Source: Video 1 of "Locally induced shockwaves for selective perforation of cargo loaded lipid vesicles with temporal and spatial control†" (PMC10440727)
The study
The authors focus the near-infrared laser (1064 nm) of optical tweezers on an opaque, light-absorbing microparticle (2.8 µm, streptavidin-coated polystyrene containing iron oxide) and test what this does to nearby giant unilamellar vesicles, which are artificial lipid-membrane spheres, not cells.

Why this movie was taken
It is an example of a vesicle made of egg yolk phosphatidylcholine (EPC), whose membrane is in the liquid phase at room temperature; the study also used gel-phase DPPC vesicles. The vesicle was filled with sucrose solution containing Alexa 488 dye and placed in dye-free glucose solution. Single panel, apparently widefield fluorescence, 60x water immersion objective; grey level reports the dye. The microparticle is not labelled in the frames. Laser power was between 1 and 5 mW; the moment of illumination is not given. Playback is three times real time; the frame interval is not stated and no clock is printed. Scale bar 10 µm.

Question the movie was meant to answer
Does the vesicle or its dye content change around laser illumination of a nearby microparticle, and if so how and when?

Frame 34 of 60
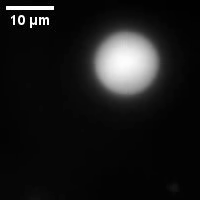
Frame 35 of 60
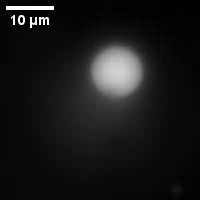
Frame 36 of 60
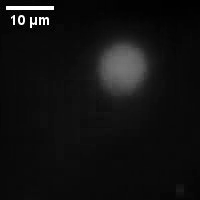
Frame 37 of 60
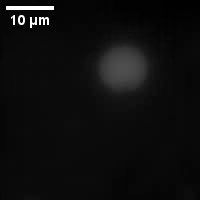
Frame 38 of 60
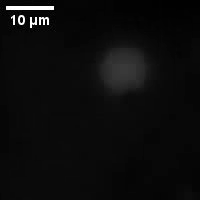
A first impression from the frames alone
The vesicle seems to give up about 40% of its spherical membrane area, so lipid loss may drive the outflow. Seen: the dye-marked diameter falls from about 13.1 to 10 µm and stays there. Established: a bilayer stretches by only a few percent before it ruptures, so elastic recoil after a pore opens cannot expel half the volume. In other work laser tweezers can draw lipid into the focus and put vesicles under tension. Inference: lipid was probably taken up at the bead or trap, shed, or folded, and its removal would keep squeezing fluid out. The companion gel-phase DPPC vesicle emptied without obvious shrinkage, which fits a need for lipids that can flow, but each is a single vesicle.

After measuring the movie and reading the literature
Burst fluid vesicle loses two-fifths of its surface
When a laser-struck bead pierces this one fluid-membrane vesicle, it shrinks within about a second to a smaller, nearly round body with roughly 40% less visible surface, so membrane was probably shed, folded or taken up, although the movie cannot show where it went.

What is missing comes first. The membrane is not labelled, the burst falls within one frame, and this is the only EPC vesicle among four movies. Where the membrane went, and whether its loss drove the outflow, is therefore untested.

The first reader's measurement is right (1 of 1 EPC vesicles). For 34 frames the vesicle is 13.1 µm across; it is 10.5 µm in frame 35 and 9.9-9.65 µm in frames 36-38. Three edge definitions put the final radius ratio at 0.74-0.78, or 38-46% less spherical area. Dimming does not shrink the measured circle, strong blur trims under 10%, and the arc away from bead and plume agrees. The remnant is nearly round, slightly less so in frames 37-38. After frame 38 size cannot be measured.

The dye shows two phases. In frame 35 total light is conserved, and the share inside the outline falls to 0.54 of its former value, matching the volume ratio of 0.51: nearly undiluted content was squirted out. From frame 36 dye falls exponentially with a time constant of 2.6 frames while radius falls only about 3%. So the idea that lipid removal 'would keep squeezing fluid out' fits the first second at most; later loss looks diffusive.

A bilayer stretches only a few percent before rupture, so membrane probably left the visible sphere or was stored as folds or tubes. Coating one bead would use about 25 of 240 µm2. The lower edge, where Fig. 1d marks the laser, is nearly held while the far edge retracts, hinting at an anchor or exit there. No shed membrane is visible.

Two of two leaking DPPC vesicles shrank much less: 3-7% in Video 2 and about 1% in Video 3 on clean arcs, up to 5% on the dented outline. That fits a need for fluid lipid but compares one vesicle with two.

The source paper already reports the shrinkage: Fig. 1d shows this vesicle, EPC consistently burst, and the mean radius ratio was 0.89, so this example is stronger than average. It does not discuss the missing membrane. The nearest precedent is electroporation, where round fluid vesicles shed lipid and gel ones buckle. Partial bursting was seen there only in charged vesicles, which counts against a simple transfer. Laser-heated enclosed beads also shrink fluid vesicles. Verdict: a real, large effect already reported as a radius change; lipid loss is a likely but unproven new case of known behaviour.

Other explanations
1. Elastic or osmotic recoil alone, about 3%. For: fast. Against: allows only a few percent of area; 38-46% lost.
2. Shock or flow ejects fluid first and slack membrane then folds or tubulates, so the excess area is a consequence, about 40% as causal order. For: mechanical trigger; a microsecond shockwave and bead jump are shown in Fig. 2. Against: nothing decisive; both steps fall within one frame.
3. Bead or trap as the main lipid sink, about 15%. For: lower edge held; dark body beside the remnant from frame 39. Against: one bead needs 25 of 240 µm2; clusters or stacked lipid not excluded.
4. Nested vesicle whose outer shell burst, about 8%. For: remnant appears in one step. Against: no inner outline in frames 1-34, smooth profile, paper says EPC consistently shrank; the near-undiluted, volume-matched loss neither favours nor excludes it.
5. Dimming, blur, display or halo artefact, about 2%: simulations and arc-limited fit speak against it.
6. Remnant stretched along the viewing axis, so area is underestimated, about 5%: against, brightness in frame 35 fits an undiluted sphere; later frames not tested.

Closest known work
Nearest opened: PMC5859178. Electroporated fluid GUVs shrink by up to ~30% in size, stay round and expel lipid as attached small vesicles and tubules; gel DPPC buckles with no detectable lipid loss; it cites earlier egg PC work (Portet 2009, not opened). Differs: electric pulses, membrane imaged.
PMC13062984 (opened; 2026): 1480 nm laser on DOPC GUVs enclosing magnetic beads; diameter ratio 0.81 ± 0.11 (n = 22), calcein loss, transient fissure. Differs: beads inside, photothermal reading; the passages I read do not account for lost area.
PMC8188222 (opened): macropore 'partial bursting' leaves a smaller vesicle with tubules at the former pore; electric pulse, only in negatively charged vesicles.
PMC10919074 (opened): leaky or bursting GUVs after macropores; no shrinkage budget in the passages read.
PMC8379499 (not opened): numerical liposome damage by cavitation.
Left as new: an area and dye budget for one photoacoustic burst (undiluted expulsion, then leakage at nearly fixed size).

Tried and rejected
Apparent shrinkage from dimming, blur, bead shadow or plume: rejected. Radius after frame 38: too faint. Dye-filled daughter vesicles: none obvious at 6x gain, but compression would hide small ones and empty membrane is invisible. Total light with a per-frame median background appeared to fall in frame 35 because the plume raises the median; with a fixed offset it is conserved. DPPC Video 2 half-maximum size rises (35.8 to 38.6 px) because of bead shadow; edge fits used. DPPC Video 3 full-circle and half-maximum outlines are distorted by dents; arc fit used.
Pore-size side check (idealised single pore): a 31 nm pore, the paper's effective mean, would need about 29 s at 8 mN/m to pass 692 µm3, so the burst needs a larger opening or several. For the later leak the paper's formula gives 37 nm here but omits access resistance; that term alone gives about 0.4 µm. Inference, not a measured pore.

